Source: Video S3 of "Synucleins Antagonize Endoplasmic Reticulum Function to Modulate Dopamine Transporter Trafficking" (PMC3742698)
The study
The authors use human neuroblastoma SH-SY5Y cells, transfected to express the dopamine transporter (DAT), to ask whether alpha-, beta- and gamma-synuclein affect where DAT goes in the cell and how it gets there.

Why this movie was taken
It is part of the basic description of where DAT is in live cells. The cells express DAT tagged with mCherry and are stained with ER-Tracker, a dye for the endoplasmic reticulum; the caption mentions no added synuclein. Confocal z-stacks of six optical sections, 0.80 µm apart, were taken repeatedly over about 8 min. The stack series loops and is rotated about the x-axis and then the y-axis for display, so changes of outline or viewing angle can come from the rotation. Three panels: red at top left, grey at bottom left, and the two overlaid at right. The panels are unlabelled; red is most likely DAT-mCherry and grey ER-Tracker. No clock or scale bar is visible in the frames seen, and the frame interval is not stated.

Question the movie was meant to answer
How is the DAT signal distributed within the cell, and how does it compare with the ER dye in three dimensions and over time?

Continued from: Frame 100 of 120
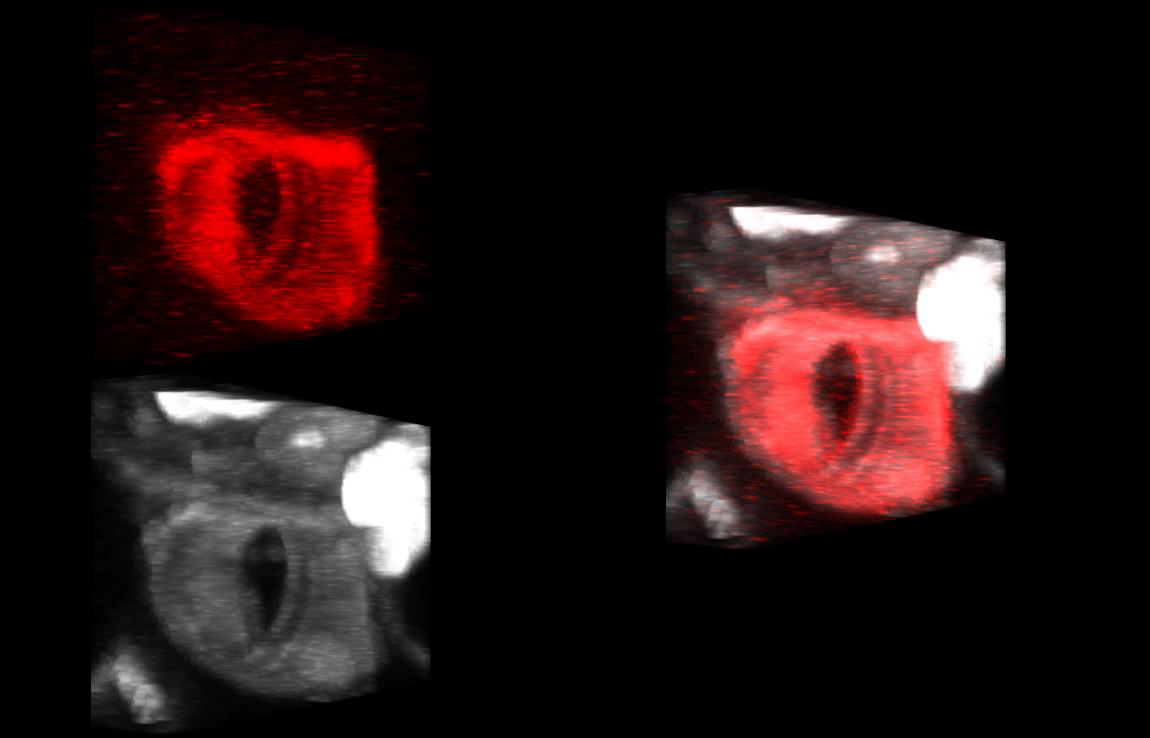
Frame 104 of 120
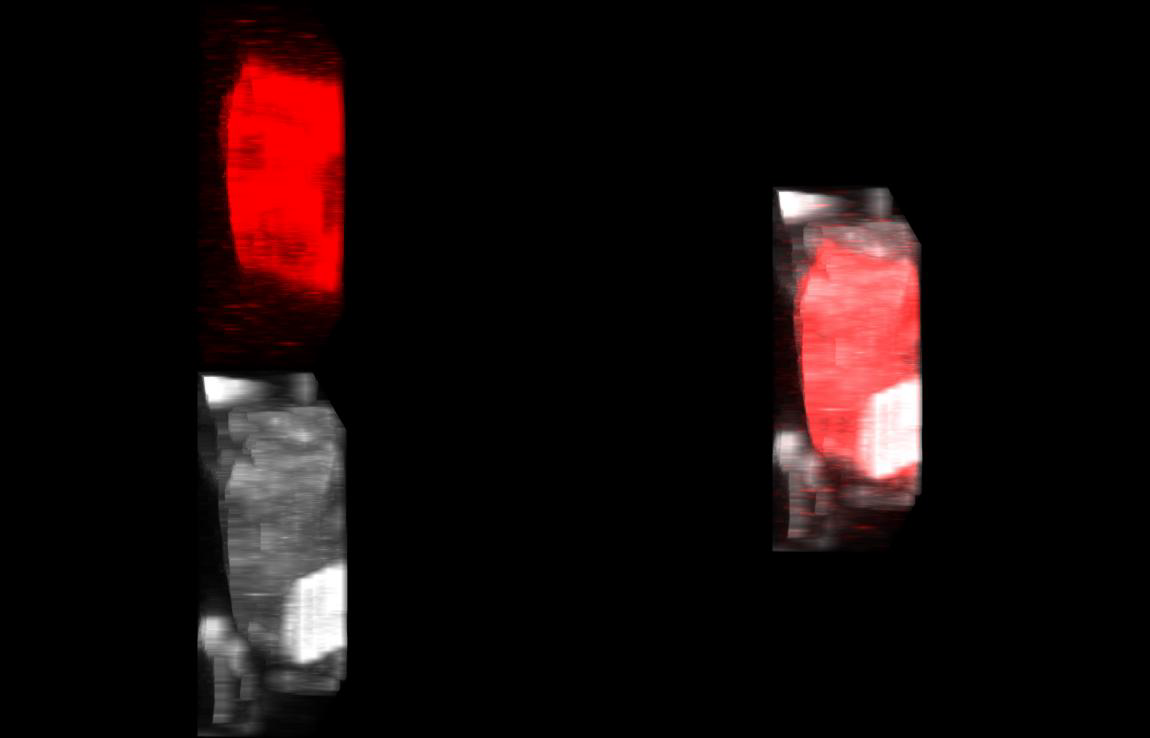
The DAT cell did not abruptly enlarge or refill. The broad, bright cytoplasm is the series returning to its first time point, and the nuclear gap then closes behind the facing wall as the view tips toward edge-on. DAT-mCherry and ER-Tracker fill this wall together through the stack, again favouring a largely ER-associated pool around the nucleus.

The match is not perfect. DAT weakens in patches mid-wall at both faces, where the dye dips less clearly. These may be thin cytoplasm over the nucleus or pockets with less transporter, and the near-saturated DAT elsewhere prevents a firm comparison.

The DAT-filled lower corner shortens in one step as the dye-rich neighbour beside it enlarges and another changes shape, more abruptly than the tilt. The step is the next stack, in which the cell had already been seen to start drawing in that end, so withdrawal or a depth change could explain it. The bright neighbour overlaps the DAT cell without matching extra DAT, so neither transfer nor dye bleed-through is suggested. No surface-directed shift is evident.

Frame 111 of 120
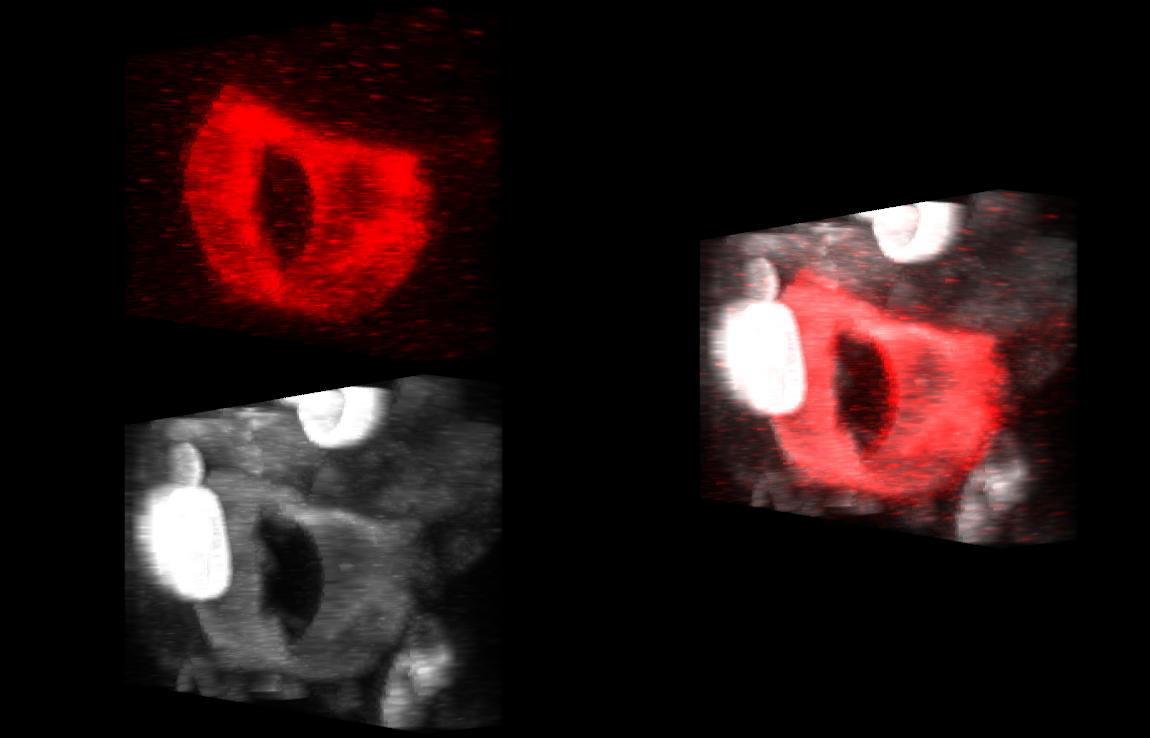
The DAT pool still forms a wall of ER-rich cytoplasm around the nucleus, now seen from the other side of the edge-on view. The nuclear gap opens steadily from a slit to an oval that DAT-mCherry and ER-Tracker both largely spare, as expected when the nucleus is uncovered by tilt rather than enlarged.

The label-poor patches do not all behave alike. One in the broad wall persists as the view opens, with weaker DAT but a less distinct dip in dye, so part of the ER-rich cytoplasm there may hold less transporter, or it may be thin. A second patch, near the lower margin, fills in during the last step, just as the smooth neighbour beside it becomes a lobed cluster. That step is a new stack, about 50 s later, so cell movement or a different depth could fill the patch without any transfer of DAT into it.

The bright neighbour slides largely off the DAT cell, whose outline stays convex and intact behind it, again supporting projection over fusion or transfer. No surface-directed shift is evident.

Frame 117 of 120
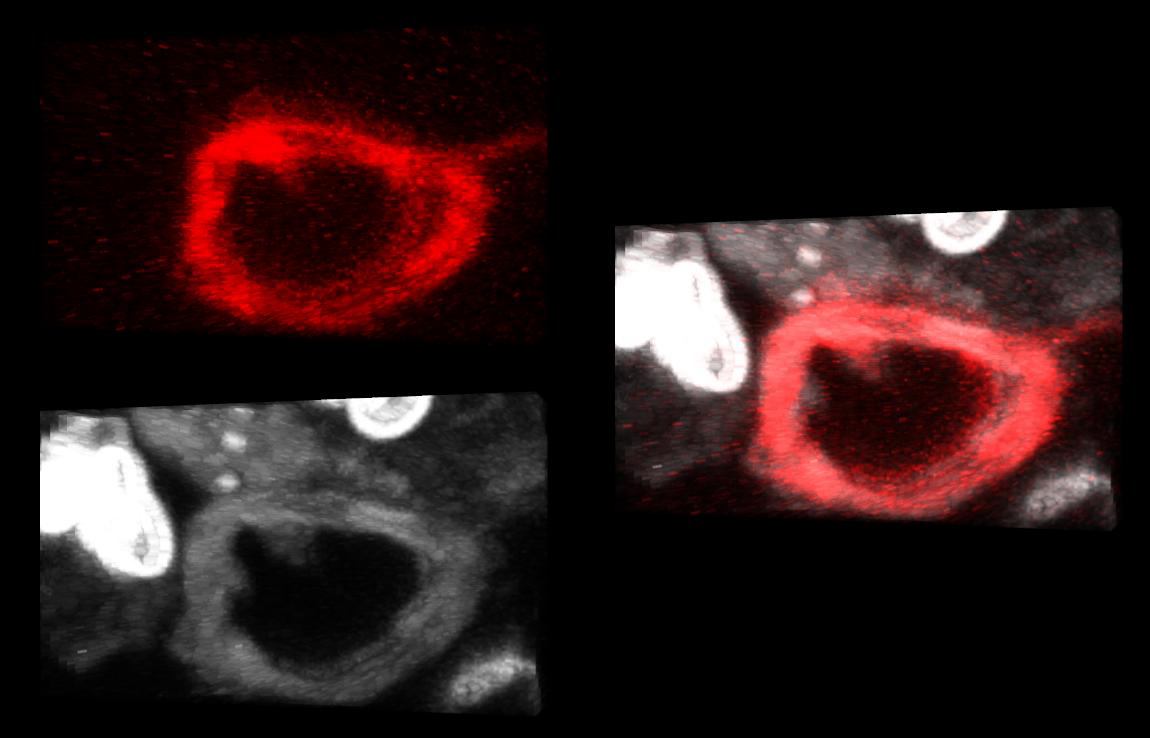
The DAT pool resolves into a closed ring of ER-rich cytoplasm around the nucleus as the view becomes nearly face-on. DAT-mCherry and ER-Tracker walls thin together while the nuclear gap widens, so most of this is the nucleus being uncovered by tilt.

A small lobe carrying dye and weaker DAT projects into the nuclear area. It first looks isolated, then joins the upper wall and persists across several steps, supporting an ER-bearing nuclear-envelope fold better than loose overlying material. The weak patch in the broad wall narrows to a crescent and largely merges with the wall's speckled inner edge. It was probably thin cytoplasm sloping over the nucleus, which weakens my suggestion of DAT-poor ER.

DAT is densest in one upper corner beside the lobe, and the dye is raised there to nearly the same degree, so this hot spot is probably ER-rich cytoplasm. DAT in the thin process has no distinct dye counterpart, leaving room for post-ER or surface transporter there. A dark gap now separates the bright neighbour from the intact DAT cell, confirming that their overlap was projection. No surface-directed shift is evident.

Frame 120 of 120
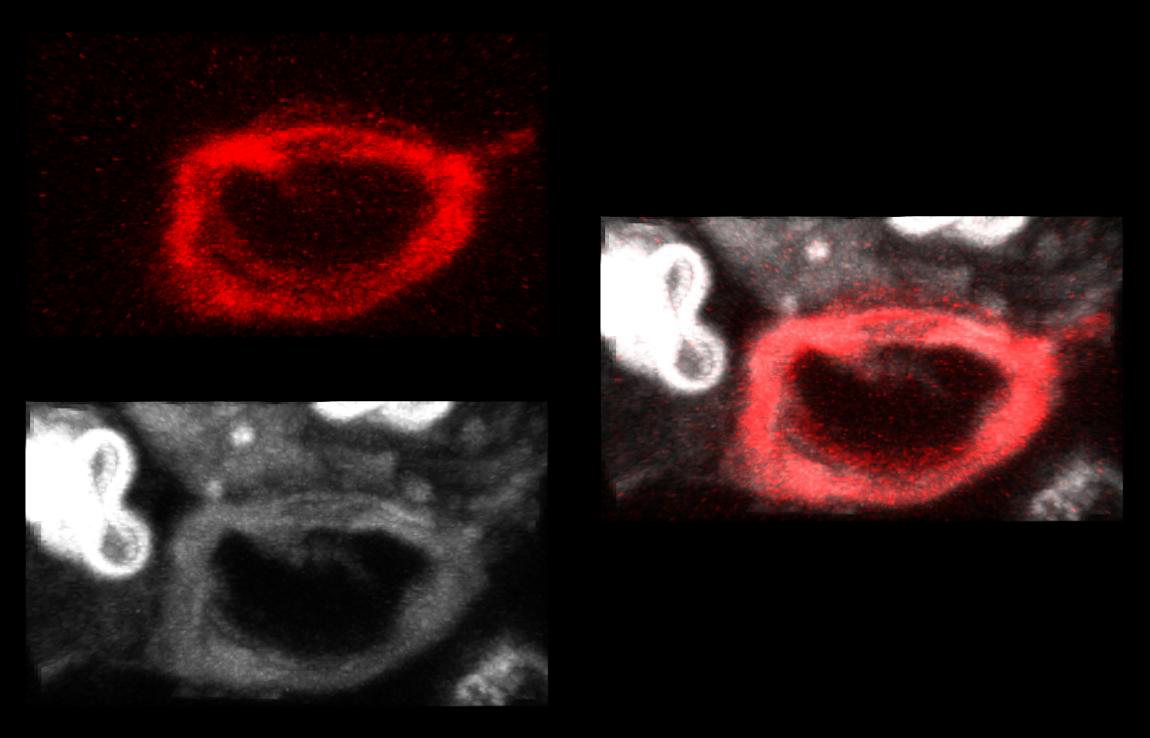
The DAT pool ends the movie as it began, in a ring of ER-rich cytoplasm around a nucleus that both DAT-mCherry and ER-Tracker largely spare. Over roughly 8 min there is no sustained move to the surface or into discrete puncta, so most of the imaged transporter probably lies in or near the ER.

In one late step, the last new stack, the small nuclear lobe spreads into a broad shoulder with faint dye strands and little DAT, while the smooth bright neighbour resolves into two ringed lobes. The shoulder stays on the same nuclear border, so the indentation has changed shape or been cut at a different depth rather than disappeared. The same arrangement appeared at frame 60, because this is the same final time point, so it is not independent evidence.

DAT remains dense at one upper corner, where the dye is raised almost equally, and at the process base, where the dye is raised less. A faint DAT haze lies outside the upper wall. Surface or post-ER transporter could contribute near the process, but without a membrane, Golgi or endosome marker the movie cannot tell.

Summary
The dopamine transporter is a membrane protein that, from other work, folds in the ER before travelling through the Golgi to the surface, where it clears dopamine. In this SH-SY5Y cell, DAT-mCherry fills a collar of ER-Tracker-stained cytoplasm around a region that both labels largely spare, almost certainly the nucleus (there is no nuclear stain). Abrupt returns at frames 21, 41, 61, 81 and 101 show one series of about 8 min replayed six times. Each pass holds ten stacks, about 50 s apart and shown for two frames each; frames 60 and 120 are identical. Repeats are therefore new views, not independent evidence.

Within each pass, the cell's end away from the process withdraws and the nucleus shifts toward the process by nearly half its width, while the outlined area falls by about a quarter (frames 1, 60 and 61). This happens along a direction that the first rotation does not shorten, and neighbours move in other directions, so neither viewing angle nor drift of the field explains it. A depth change may contribute, but one up this tapering cell would draw in both ends. The cell body therefore probably moved or pulled in its far end; the process thins but remains. Apparent nuclear closing and opening follows the rotation. No sustained transfer of DAT to the surface or into puncta appears.

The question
Partly answered. Most DAT shares the perinuclear cytoplasm with the ER dye, face-on at the start (frame 1) and end (frames 60 and 120), and through depth when the stack is tilted about either axis (frames 13, 50, 68 and 104). The two signals rise and fall together across the cell (correlation about 0.65 to 0.7 in face-on views, start to end), most of the brightest DAT spots lie where the dye is also above average, and DAT rises smoothly from the cell edge without a surface peak. Over the series DAT dims by about 20% and the dye by about 13%, possibly from bleaching or a thinner sampled layer. Bright dye-stained neighbours lack DAT, so dye bleed-through is unlikely to explain the overlap. The match is incomplete, mainly toward the process (frames 60, 91 and 120).

A large ER-associated pool that persists for about 8 min while the cell body moves is the best reading. Six sections, projected views and limited axial resolution prevent ER from being separated from endosomes or a thin surface layer. DAT is also partly saturated early in each pass, though hardly at all by the end, and this is one cell. The companion single-section movie (Video S2) shows the same broad sharing of perinuclear cytoplasm by DAT and the dye, around nuclei that both spare.

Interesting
1. DAT exceeds the dye modestly at the process-side end of the cell body, and the thin process has a DAT peak without a distinct dye peak (frames 60, 91 and 120). It could be Golgi, endosomal or surface transporter, or ER too sparse to see beside a stained neighbour. Confidence is low to moderate; apparent excess at some other corners was matched by raised dye (frames 91 and 117). Unsaturated imaging with Golgi, endosome and membrane markers, or surface labelling of an extracellular DAT tag, would test this.

2. A small lobe carrying dye and weaker DAT indents the same stretch of nuclear border in many of the stacks, changing from a rounded lobe to a shoulder (frames 29, 55, 117 and 120), and a separate strand crosses the nuclear area in several (frames 61, 86 and 91). They may be ER-continuous folds of the nuclear envelope; in other cells such invaginations enclose cytoplasm, carry ER proteins and can be stable through interphase (PMC9243388). Confidence is moderate that they contain ER and that the lobe persists, low that they are folds. Lamin and DNA labels with finer z-steps, or electron microscopy, would distinguish them from overlying ER.

3. Some DAT-poor, intensely dye-stained rings and solid bodies lie beside the cell (frames 29, 60 and 91). The single rings are smaller than the nucleus, and Video S2 shows similar bodies a few micrometres wide with smaller vesicles inside, so they may be blebs, vacuole-like bodies or fragments of dying cells rather than whole rounded cells. Confidence is low. Viability and caspase dyes, with a genetically encoded ER marker, would test this.

